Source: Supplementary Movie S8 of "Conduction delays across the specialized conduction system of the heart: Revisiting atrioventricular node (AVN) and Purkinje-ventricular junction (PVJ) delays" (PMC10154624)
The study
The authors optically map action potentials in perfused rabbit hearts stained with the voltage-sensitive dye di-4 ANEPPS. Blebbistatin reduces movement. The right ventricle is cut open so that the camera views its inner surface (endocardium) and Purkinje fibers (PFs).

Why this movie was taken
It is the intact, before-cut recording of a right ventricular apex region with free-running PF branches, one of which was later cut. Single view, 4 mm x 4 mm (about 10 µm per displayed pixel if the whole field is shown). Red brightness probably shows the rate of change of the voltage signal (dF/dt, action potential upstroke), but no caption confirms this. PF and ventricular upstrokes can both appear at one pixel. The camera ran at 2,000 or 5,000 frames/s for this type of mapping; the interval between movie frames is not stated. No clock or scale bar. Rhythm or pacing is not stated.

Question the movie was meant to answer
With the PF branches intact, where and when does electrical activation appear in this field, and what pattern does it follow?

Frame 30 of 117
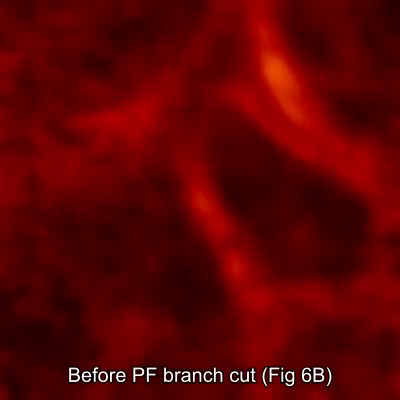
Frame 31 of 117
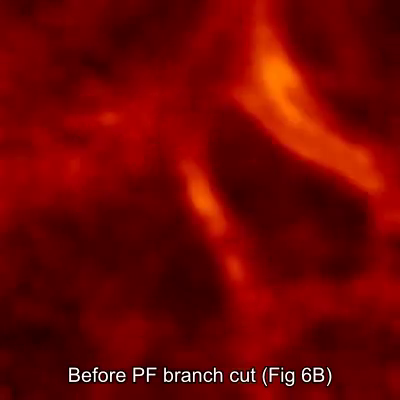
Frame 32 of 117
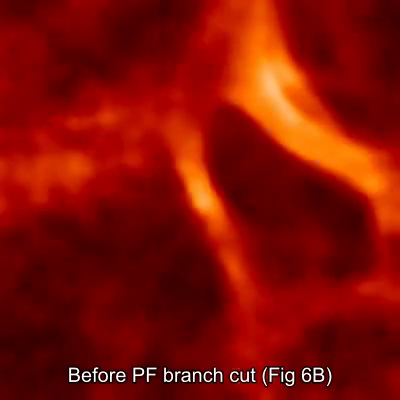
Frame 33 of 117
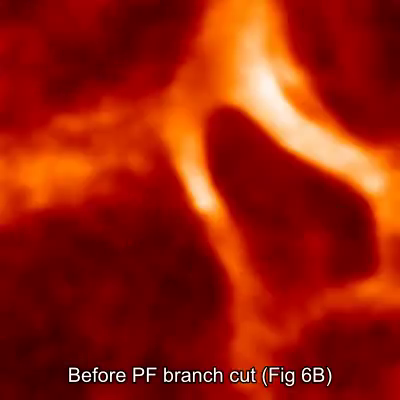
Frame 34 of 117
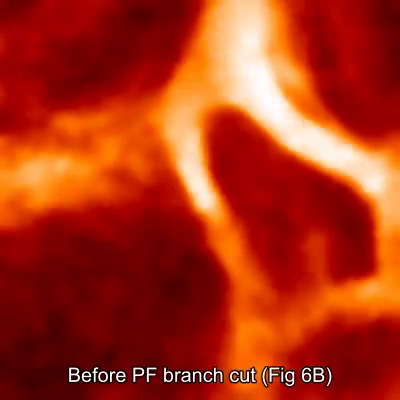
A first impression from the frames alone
The inverted V is not simply the earliest muscle: the first-lit part of the left bundle stays in upstroke longer than the V above it. Seen: at frames 30-31 the left bundle is steepest in its middle and toward the lower branch point, and the bend fills in only by frames 33-36. Yet at frames 37-40 the upper part near the bend goes quiet first, and the V's left arm ends near the earliest site. The lower bundle, already lit at frame 30, is still strong at frame 40. On the right, tissue near the edge lit by frames 31-34 also outlasts the V. Onset order therefore does not predict finishing order. Inference: the V may mark free-standing trabeculae or fibers that give one brief upstroke, while lower stretches lie on wall muscle whose later upstroke adds to the same pixels. This revises the notes, which explained the V by early timing alone. Display saturation hides exact peaks.

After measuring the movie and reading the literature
Two overlapping electrical waves lengthen a muscle strand's signal
In one recording of a rabbit heart, the part of a thin strand that lights up first also stays lit longest, most likely because its pixels mix the strand's own early wave with a later wave in the neighbouring wall, while the fork above it shows a single brief wave.

What cannot be settled here: no depth image, microelectrode or unfiltered trace exists, so the cause is inferred from one beat in one field.

The first reader saw that the strand lit first below the fork does not finish first. That is correct. The V is on at frame 33 and off at 38-40 with one peak; the left mid-bundle is on at 31 and off at 46-47. Early-lit pixels still active at frame 43 were 1,040 of 1,040 at the left tip, 2,567 of 2,567 in the lower left strand, and 99% of 3,325 at the right tip. Early timing alone cannot explain the dark V. Saturation is not the problem; each pixel appears scaled to its own maximum.

The signal's shape points to two overlapping waves. Two separate humps appear in 20% of left-tip and 49% of right-tip pixels, and in none of the V or wall control pixels. The later hump coincides with the wall's upstroke at 40-41. Across the lower bundle the onset changes but the end does not; across the V the end changes sharply. A V waveform plus a wall waveform fits all 180 sampled strand pixels better than a single slowed V waveform.

Several results temper this. The same mixture also wins in 104 of 120 wall control pixels, so the fit is not diagnostic alone. The lower left strand has no separate humps (0 of 2,567). On the right, two V-shaped waves fit almost as well. After the cut the V stays brief, even where tissue on both sides peaks 4-9 frames later, and the left continuation shortens to 9-11 frames; but the right one remains 12-13, and lower left pixels with wall 4-5 frames later on one side are only 8-9 wide.

The anatomical half is weaker. Fig 6A shows the fork arching around a dark recess, but a second window lies beside the lower left limb. Wall beside the strand would look like wall under it. The early wave could be muscle or Purkinje tissue; an earlier faint wave at frames 24-29 and an after-cut speed near 0.6 m/s, assuming 0.5 ms per frame, favour muscle.

The paper already states that pixels sum several layers and shows double upstrokes elsewhere, not for Fig 6 in what I read. Lengthening by depth and scatter is established. What remains is a local example and a caution: the maximum-slope time jumps 6 frames within 0.2 mm along a strand whose onset does not.

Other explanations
1. Purkinje plus ventricular upstroke along one strand, the paper's own account of double upstrokes (about 17%). For: the 3 ms gap falls in its 2-13 ms range and Fig 4C shows a similar double peak. Against: a separate faint signal already runs along the strands at frames 24-29. After the cut the V conducts about 1.4 mm in 5 frames, about 0.6 m/s if 0.5 ms/frame, just below the paper's 0.7-3.7 m/s for Purkinje. Not excluded.
2. A notched or slow upstroke in a single layer, from electrotonic load where a thin strand joins a sheet (about 10%). For: broadening sits near the V tips; V plus V fits the right tip nearly as well. Against: a simply stretched wave fits badly; the later hump and the end match the wall. Needs a microelectrode.
3. Early timing alone (the earlier notes): rejected as sufficient; the mid-bundle starts before the V and ends after it.
4. Display or processing artefact (about 3%). Saturation rejected. The stated 13 ms filters broaden everything, but the same pipeline leaves the V narrow. Per-pixel normalisation distorts relative size. Residual motion was not tested.

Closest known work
PMC10154624 (source, opened) is nearest: several upstrokes summed in one pixel over trabeculae and Purkinje fibres, assigned to Purkinje then ventricle. Left as new: the same effect in the Fig 6 field, where the first-lit strand outlasts the fork, with the later hump timed like the wall. 
PMC4400155 (opened, passages): rabbit heart, optical upstrokes lengthened by depth-weighted and lateral-scatter components; same physical cause, but epicardial, near-infrared dye, no strands. 
PMC6798176 (opened, abstract passage only): slower optical upstrokes attributed to signal averaging. 
PMC6010581 (opened, passages): sheep wedges with free-running Purkinje fibres; upstroke shape used to separate surface from intramural activation. 
PMC7456775 (opened, one passage): review listing scattering as a challenge.

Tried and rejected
Saturation hiding peaks: rejected. Early timing alone: rejected. A single stretched upstroke: disfavoured in 180 of 180 strand pixels, but also in most wall control pixels, so the fit alone is not diagnostic. Strict two-peak detection over the whole field marked about 5% of pixels, including noisy ones at left. The upper right arm's free-shift fits hit the search limit. Pixel-by-pixel before/after registration was not attempted because the tissue shifted; paths and regions were placed by eye.

